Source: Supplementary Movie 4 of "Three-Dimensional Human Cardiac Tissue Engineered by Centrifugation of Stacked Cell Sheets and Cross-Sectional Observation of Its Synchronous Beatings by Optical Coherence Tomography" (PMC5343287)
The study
The authors grow sheets of cardiac cells derived from human induced pluripotent stem (iPS) cells (line 201B7; about 80% of cells positive for cardiac proteins), stack them into thicker tissue, use brief centrifugation to speed attachment, and view the tissue in cross-section with optical coherence tomography (OCT), a noninvasive near-infrared method.

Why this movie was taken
It films a stack of five cardiac cell sheets in vertical cross-section (IVS-2000 OCT system). Grey is the OCT signal; labels mark the cell sheets and the culture surface beneath. Green is not a fluorescent marker: it is computed and marks regions judged to be beating, where the OCT signal correlation across 0.09 s falls below a set level. There are two recordings, one just after the fifth sheet was added and centrifuged, the other at 60 min; for the later observation the paper says the stack was detached from the dish so that oxygen and nutrients could reach both sides. Recorded at 35 frames/s, shown at real-time speed. The labelled field is 4.9 mm wide and 3.6 mm high.

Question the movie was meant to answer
Where in the layered tissue does beating occur, and how does it spread across the layers at each time?

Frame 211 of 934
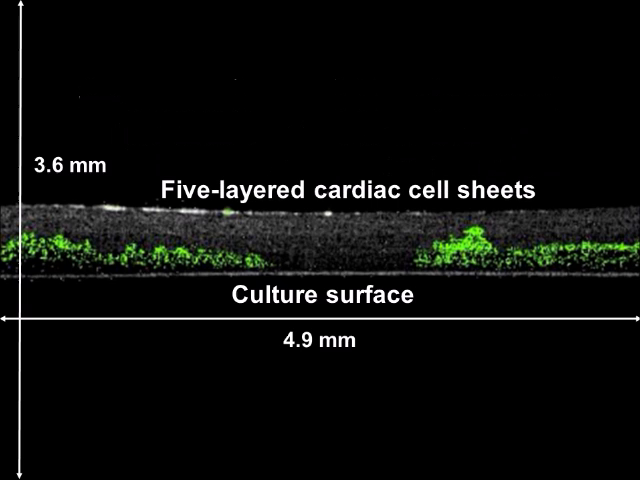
The system is an engineered slab of human heart muscle: five sheets of iPS-derived cardiac cells, about 80% positive for cardiac proteins, stacked on a culture surface. Such cardiomyocytes typically fire spontaneously. Each action potential admits calcium, which releases more from internal stores and makes the sarcomeres shorten. Within a sheet, gap junctions pass the excitation from cell to cell; between stacked sheets, new contacts must form before the layers can beat as one tissue. The movie asks how far that coupling has progressed, using loss of OCT correlation over 0.09 s as a proxy for contraction.

Here the tissue is caught in a beat confined largely to its lower part. Detected motion occupies the lower layers on both flanks, while most of the upper tissue and a central stretch about 1 mm wide stay below threshold. On one flank the motion climbs well into the upper half, perhaps where sheets have already joined or where lower cells tug on those above. This is probably the recording made just after the fifth sheet was added, when the upper sheets may be poorly coupled or still recovering from handling. The quiet centre could be uncoupled, not yet activated, or moving too little to register; one frame cannot separate these.

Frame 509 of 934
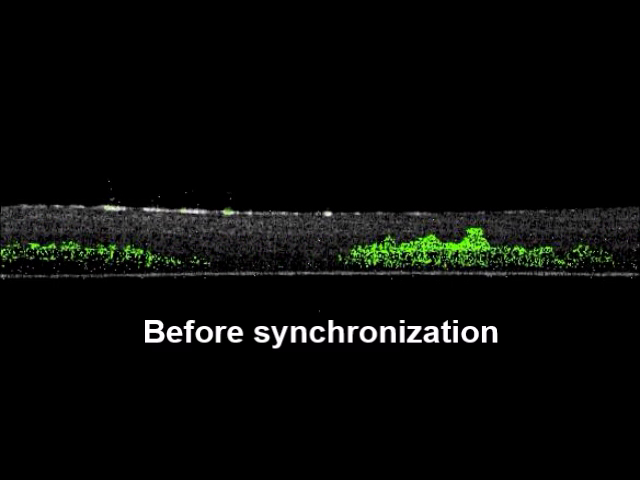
The upper sheets can contract, but they do not follow every beat below. Soon after the recording starts running, at least 0.4 s after the lower wave reached the spot where motion had climbed, the upper sheets suddenly move there. Motion fills most of the depth back to the wave's entry flank within about 0.1 s and reaches the far flank in about 0.4 s (roughly 8 mm/s). A thin upper layer moves on for some 0.4 s more, probably relaxing. Excitation may have crossed a weak contact, or an upper pacemaker may have fired by itself. The next two lower beats pass with the upper tissue almost still, apart from a brief rise at the same spot, matching the "Before synchronization" label.

The lower layers conduct contraction as a travelling wave, so the quiet centre was not uncoupled tissue but the gap between successive beats about 1.2 s apart. Each wave crosses at about 2.7 mm/s overall, near 4 mm/s through the centre and 2 mm/s on the flanks. Paced control iPS-cardiomyocyte monolayers conduct at about 9-11 cm/s [PMC7844414], so gap junctions may be sparse or excitability low. A weaker stretch travels within each band, probably the pause between shortening and relaxation.

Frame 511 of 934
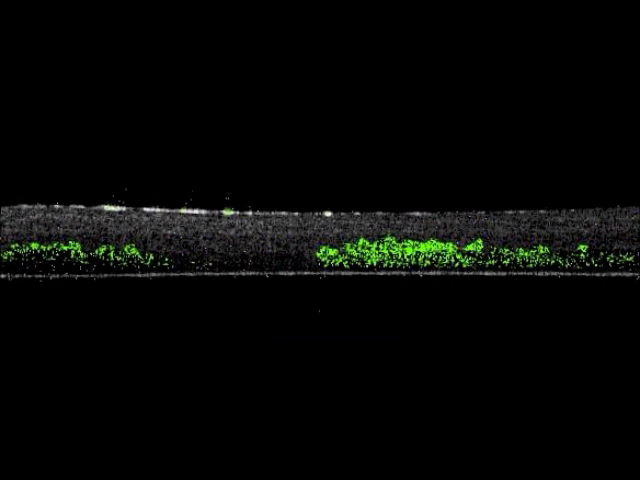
The lower layers carry the same contraction wave a little further. Over about 0.06 s the leading edge of the second beat moves roughly 0.2 mm across the central quiet zone, while the trailing edge of the first retreats ahead of it in the same direction. The quiet stretch keeps roughly its 1 mm width as it shifts, supporting the view that it is resting tissue between beats. The front's pace is a few millimetres per second, in line with the earlier slow estimate, though two frames this close together give only a rough value because each motion map spans 0.09 s.

Behind the front, the spot where motion had climbed into the upper half has already dropped back by about 0.1 mm, and the tissue around and above it stays quiet. No activity spreads outward through the upper sheets from there. This brief, local rise is probably lower cells pulling on attached tissue, though excitation that enters a small contact and dies out would look similar.

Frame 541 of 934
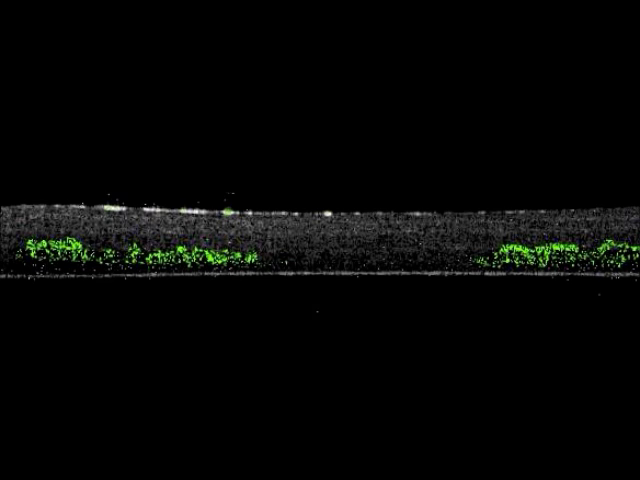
The lower sheets carry one full beat through the centre and begin receiving the next from the same flank. The front advances about 2.2 mm in 0.86 s, averaging 2.6 mm/s but slowing partway, probably where coupling is weaker. Central cells that were resting move, then fall quiet again as a third front enters, confirming that they can be excited. The weaker stretch follows the front by about 0.6-0.9 mm, supporting the idea of shortening, a brief pause near peak contraction, then relaxation.

The resting gap is now about 1.7 mm wide, not a fixed 1 mm; relaxation ends unevenly, with the rear edge lingering before it retreats quickly. Repeated entry from one side suggests a steady pacemaker or a re-entrant circuit outside this plane. If waves cross the section obliquely, their true speed is even lower.

The upper sheets stay below threshold, but the fixed upward rise returns, weaker, about 0.4 s after it first appeared, as the lower cells beneath it begin their second burst of motion. Two pulses per beat in step with the cells below favour a local attachment pulled from beneath.

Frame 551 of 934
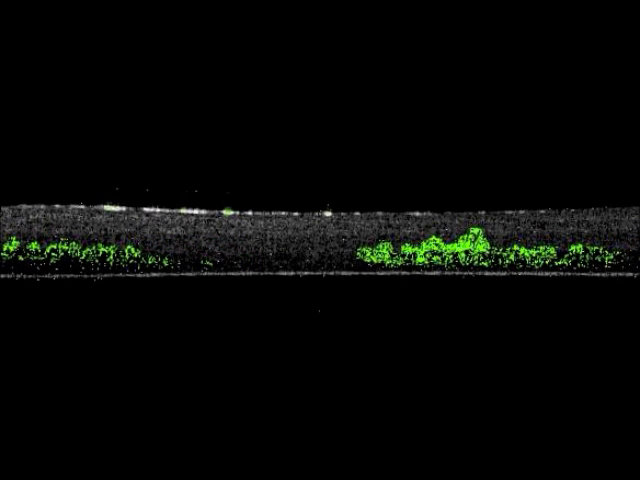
The lower sheets carry the next beat into the resting centre, and the wave speeds up as it goes. Its front covers about 0.9 mm in 0.29 s, averaging roughly 3 mm/s, but it creeps at about 1.5 mm/s near the site of the upward rise before running at 4-8 mm/s beyond it. Tissue there is therefore unevenly coupled or excitable; cells may also cross the motion threshold abruptly once shortening becomes strong. The previous beat's tail retreats the same way, and the resting gap narrows to about 1.1-1.4 mm.

The upward rise returns as a fixed feature: about 0.2 s after the front's edge reaches it, motion climbs about 0.1 mm above the lower band, staying put while the front moves on. Recurrence with successive beats indicates a stable local attachment. The delay fits pulling that builds with contraction, but slow conduction across a small contact remains possible. No wave spreads from it, so the upper sheets remain largely unsynchronized.

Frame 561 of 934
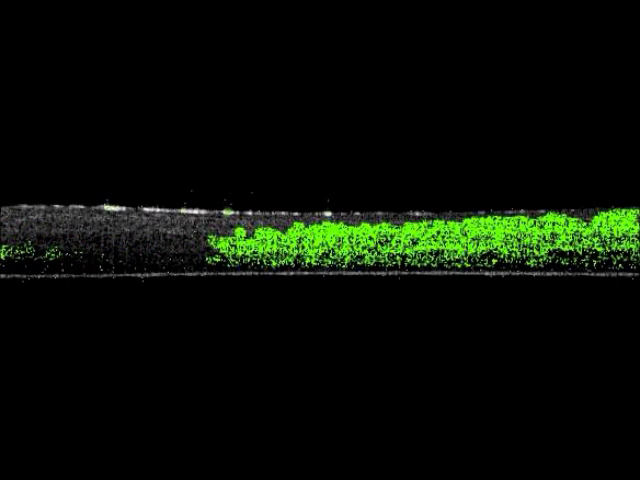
The upper sheets beat again, for the first time since the recording's opening beat 3.5 s earlier: within about 0.2 s, motion fills most of the slab's depth from the lower wave's front back to the flank it entered from. As before, it broadens first around the recurrent upward rise, then spreads both with the lower wave and back toward the entry flank, covering roughly 0.8 mm in 0.14 s (about 6 mm/s) on the return side. The two passages in between left the upper tissue still.

The backward spread crosses tissue whose lower cells had nearly stopped moving, so their local pull cannot easily explain it. Excitation may have crossed a small contact and recruited the upper sheets; an independent upper pacemaker is the main alternative. The upper sheets follow the lower cells at the rise by about 0.2 s, against at least 0.4 s in the opening beat, so any crossing is variable as well as unreliable.

The leading front jumps about 1.1 mm in 0.29 s, unevenly, perhaps helped by upper-layer pulling. Ahead of it, tissue stays at rest through its depth.

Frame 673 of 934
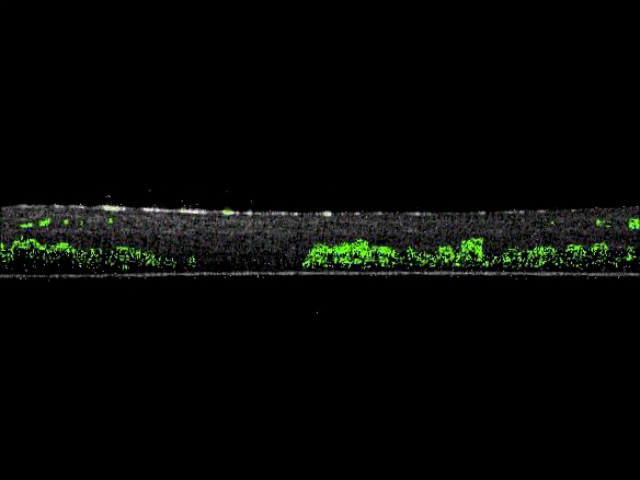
The upper sheets take part in some beats, late and separately from the lower ones. After another lower beat that leaves them still, a full-depth beat fills nearly the whole slab, starting again near the fixed rise about 0.3 s after the lower cells there. From mid-section it sweeps to the far flank within about 0.3 s (roughly 5-6 mm/s). The lower centre then falls quiet while a thin upper layer keeps moving above it, so local pulling from below cannot explain that layer's motion. The upper tissue pauses briefly before this second phase, so late relaxation or recoil of sheets activated later probably explains it. It fades from the centre toward both flanks.

Meanwhile the next beat enters through the lower sheets at about 3 mm/s, with a resting gap of about 0.8-1.1 mm ahead.

The upper sheets have now joined three of the first six lower beats. Their intervals, 3.5 and 2.3 s, are close to three and two lower cycles, as intermittent transmission would give. Their delays behind the lower cells range from about 0.2 to at least 0.4 s, though, so an upper pacemaker at a similar rate remains possible.

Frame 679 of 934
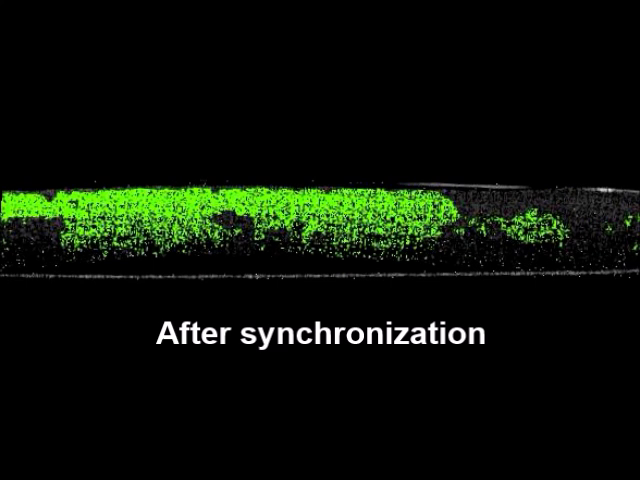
The stack now contracts through much of its depth as one tissue. This is the 60-minute recording, so the change reflects about an hour of biology rather than 0.17 s. Motion fills the upper and middle layers along roughly 3.5 mm and ends toward one flank at a steep edge spanning several sheets. Earlier, the lower sheets led and the upper ones followed late. New contacts, probably including gap junctions, could now let excitation cross between sheets quickly.

Coupling may still be uneven: small mid-depth and lower areas stay quiet, one flank moves mainly in its upper part, and a separate mid-depth patch moves beyond the edge. That patch could be early activation or late relaxation.

A dark gap now lies between the moving tissue and the dish, consistent with detachment, although OCT signal fades with depth. Free of the dish, the stack may shorten more and drag passive layers along, so shared motion alone does not prove electrical coupling. A single frame cannot show the wave's direction.

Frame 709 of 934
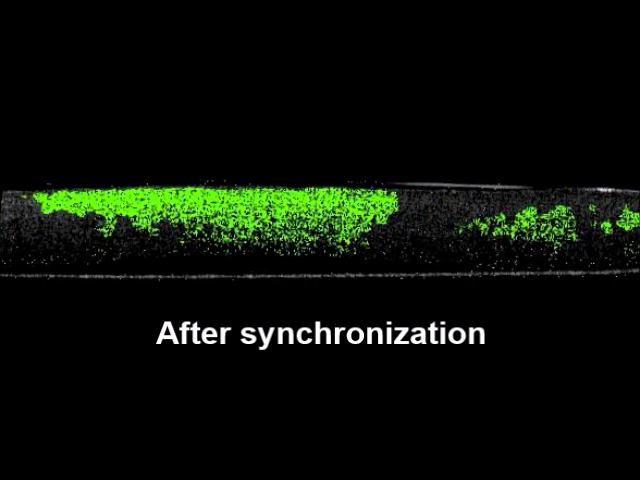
The stack now starts its beat in the upper sheets and passes it outward and downward, reversing the earlier lower-led order. The previous beat runs to the far flank at roughly 7 mm/s. Motion stops first near the next beat's origin, and most of the tissue rests before a band about 1.3 mm long appears in the upper sheets. Within 0.14 s this band spreads about 1 mm toward one flank and 0.5 mm toward the other, while motion deepens mainly where it began. Excitation probably starts at, or surfaces from outside this plane at, an upper site, then crosses new junctions downward; mechanical dragging could also produce the deepening.

The separate mid-depth patch is the previous beat's tail, so it reflects late relaxation rather than early activation. The uneven edges I attributed to patchy coupling are therefore largely timing. Beats recur in roughly 0.9-1 s, only slightly faster than before, so the clearer gain is in spread across layers.

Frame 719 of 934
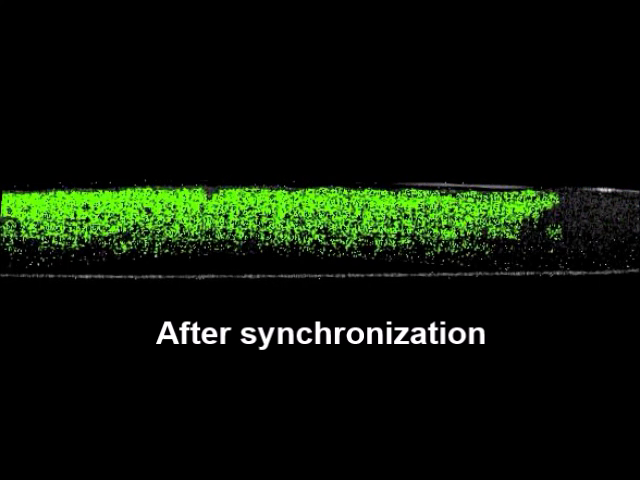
The upper sheets carry the new beat to both sides, and deeper layers join behind them, so nearly the whole section is contracting while only the last 0.6 mm of one flank still rests. Motion reaches the nearer flank first, within about 0.06 s. Toward the far flank the front covers about 1.2 mm in 0.29 s, averaging 4.3 mm/s with an uneven pace. The 7 mm/s I gave the previous beat came only from the last 1.4 mm of tissue, so the difference may reflect place rather than a slower beat. Just after stacking, the lower waves averaged about 2.7 mm/s across the section but already reached about 4 mm/s in its centre, so any gain in speed along the sheets is modest.

On the nearer flank, depth fills in about 0.2 s after the upper sheets move, and the far front is likewise led by its upper part. Conduction from sheet to sheet is therefore probably slower than along a sheet, perhaps because fewer junctions bridge the interfaces; passive dragging could give a similar lag.

The previous beat's mid-depth tail shrinks in place and nearly vanishes as the new front arrives, supporting late relaxation.

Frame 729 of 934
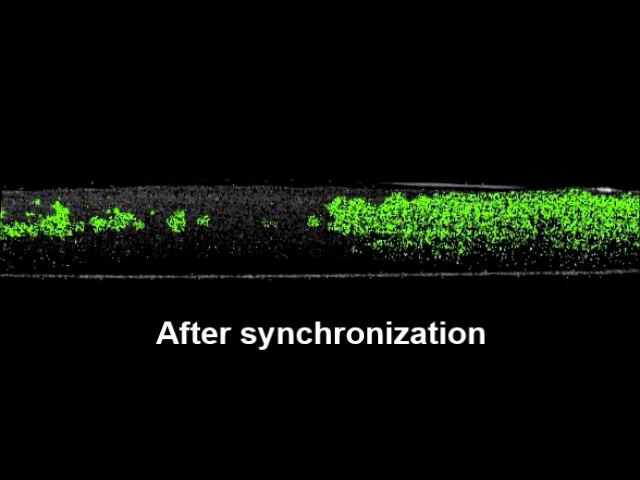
The stack completes activation, then begins returning to rest from the beat's upper starting region outward. The upper front covers about 0.5 mm of the resting far flank in 0.06 s (roughly 8 mm/s, a coarse value), and the flank soon moves through its depth. Meanwhile, the upper tissue where this beat began falls quiet first, about half a second after it started moving. This first-in, first-out order fits a shared contraction cycle offset by conduction time.

The boundary with the still-moving far half then holds near mid-section for about 0.14 s. Because cells there started nearly as early as the origin, late activation alone cannot explain their longer motion; pulling from the far side probably prolongs it.

Toward the nearer flank, upper and lower layers stop before a mid-depth band, which breaks into shrinking patches. My earlier reading of this tail as a separate patch was too narrow: it recurs along the stack, perhaps because middle sheets relax late or shear between their neighbours, although weak deep signal may hide lower motion.

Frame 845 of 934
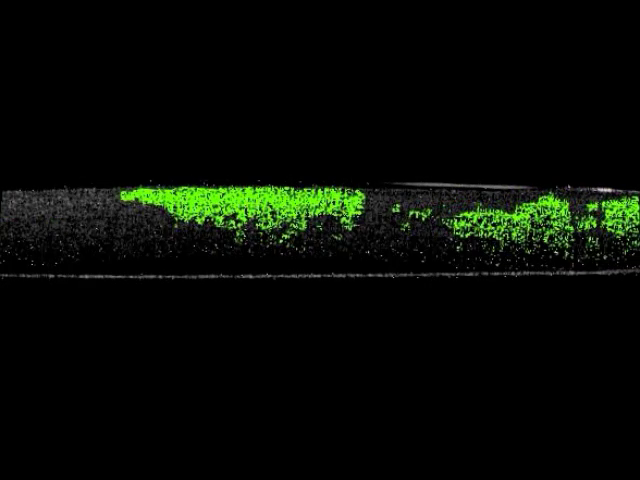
The stack keeps a synchronized rhythm of about one beat per second, but beats are not identical in depth. Three beats after the last note, about 3 s, the relaxation pattern returns closely, with shrinking mid-depth patches at nearly the same sites, so they probably mark fixed structure such as uneven bonding. One beat in between differs: the upper sheets contract as usual, but about 0.7 mm of deep tissue under the starting site barely moves, while deep tissue on both sides does. The next beat comes after the longest interval, about 1.1 s. Deeper layers are thus recruited, or pulled, at several places along the section, and that stretch was perhaps weakly coupled or not yet recovered.

The beat's onset is now clearer. Motion first appears as two adjoining spots, about 0.4 mm long together, confined to roughly the top 0.1 mm, while neighbouring and underlying tissue is at rest. Local pulling within this section cannot easily explain that. A pacemaker in the upper sheets, or excitation arriving from outside the plane, fits better. Within about 0.11 s the upper motion spreads 0.8 mm toward the nearer flank and 0.65 mm toward the far one (about 6-7 mm/s). A wave surfacing obliquely would inflate those speeds. Deeper layers join mainly around the origin, while the far flank is still finishing the previous beat.

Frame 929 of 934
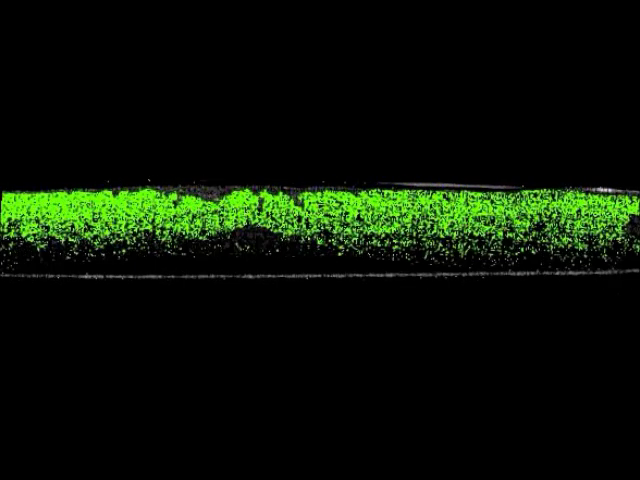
The stack runs another synchronized beat from the same upper site, two beats after the last note, so its rhythm holds at about one per second. Just before onset, the starting half rests through its depth while the far flank still moves.

The upper sheets then carry activation about 0.9 mm toward the nearer flank in 0.11 s (about 8 mm/s), but the far front holds a steadier 4-5 mm/s until the section is almost fully moving. The near-equal spread I reported therefore covers only the first moments; fibre alignment, coupling or an oblique wave could cause the asymmetry. Deeper layers again join later.

About half a second after onset, motion around the origin starts to stop at both the upper surface and the underside. This probably begins the mid-depth tail. Far-flank motion outlasts 0.6 s, so late arrival alone cannot explain it; slower relaxation or pulling by neighbours may contribute. Shared timing is clear, but OCT motion cannot by itself prove electrical coupling.

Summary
Five sheets of iPS-derived heart cells change from loosely linked layers into tissue that beats through most of its depth. Cardiomyocytes typically fire spontaneously and pass excitation through gap junctions, which must form anew between stacked sheets. After a held opening image, the first recording runs from about frame 421 to 674 (7.2 s at 35 frames/s). The lower sheets beat every 0.9-1.3 s and carry contraction sideways at about 2.7 mm/s overall, nearer 4 mm/s in the centre and 2 mm/s on the flanks. The upper sheets join only some beats. They do so three times, near frames 435, 557 and 639, starting each time near one fixed site where motion also climbs briefly on other beats, and 0.2 to at least 0.4 s after the lower cells there.

The second recording (frames 679-934), made at 60 min, shows beats about 1 s apart, each moving upper and deeper tissue, though one leaves a deep stretch under the starting site nearly still. Motion starts in the upper sheets, spreads sideways at roughly 4-8 mm/s and deepens within about 0.1-0.2 s. New junctions probably contribute; two rat cardiac sheets couple electrically about 40 min after layering [PMC3189561]. Detachment from the dish may also free the tissue to move.

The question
Just after stacking, beating occurs mainly in the lower sheets and crosses from one flank to the other (frames 477-551). It reaches the upper sheets late and only on some beats (435, 561, 641). At 60 min, every beat involves most layers, starting in the upper sheets and spreading to both sides and downward (709-729, 845, 929).

The movie answers clearly where motion occurs in this section, but only partly how excitation spreads. Passive pulling can resemble conduction, deep signal is weak, waves may cross the plane obliquely, the detached stack may not lie in the same plane as before, and the hour of coupling itself was not filmed.

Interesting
First, the upper sheets initially join the first, fourth and sixth lower beats. Their intervals (about 3.5 and 2.3 s) are close to whole numbers of lower cycles, as conduction that often fails at a weak contact would give. The delays vary about twofold and the same intervals fit an upper pacemaker near 1.2 s that skips beats, so confidence in conduction is low to moderate. Roughly the upper half of the stack joins together, so the weak interface probably lies near mid-depth, not only beneath the last sheet added. Dual-depth calcium imaging while pacing the lower sheets would test this.

Second, even the fastest wave is far slower than the 9-11 cm/s measured in paced control iPS-cardiomyocyte monolayers [PMC7844414]. Sparse junctions or low excitability could explain it. I am fairly sure of the apparent speed, less of its cause. Voltage mapping from above, with connexin-43 staining, would help.

Third, the leading site moves from lower to upper sheets, mid-depth motion lingers in recurring patches, and one later beat (near frames 769-790) spares about 0.7 mm of deep tissue beneath its origin while deep tissue beside it moves. A new dominant pacemaker and uneven bonding are possible; confidence is low because pacemakers may lie outside the plane. Volumetric OCT with voltage imaging, comparing attached and detached stacks, would test both.

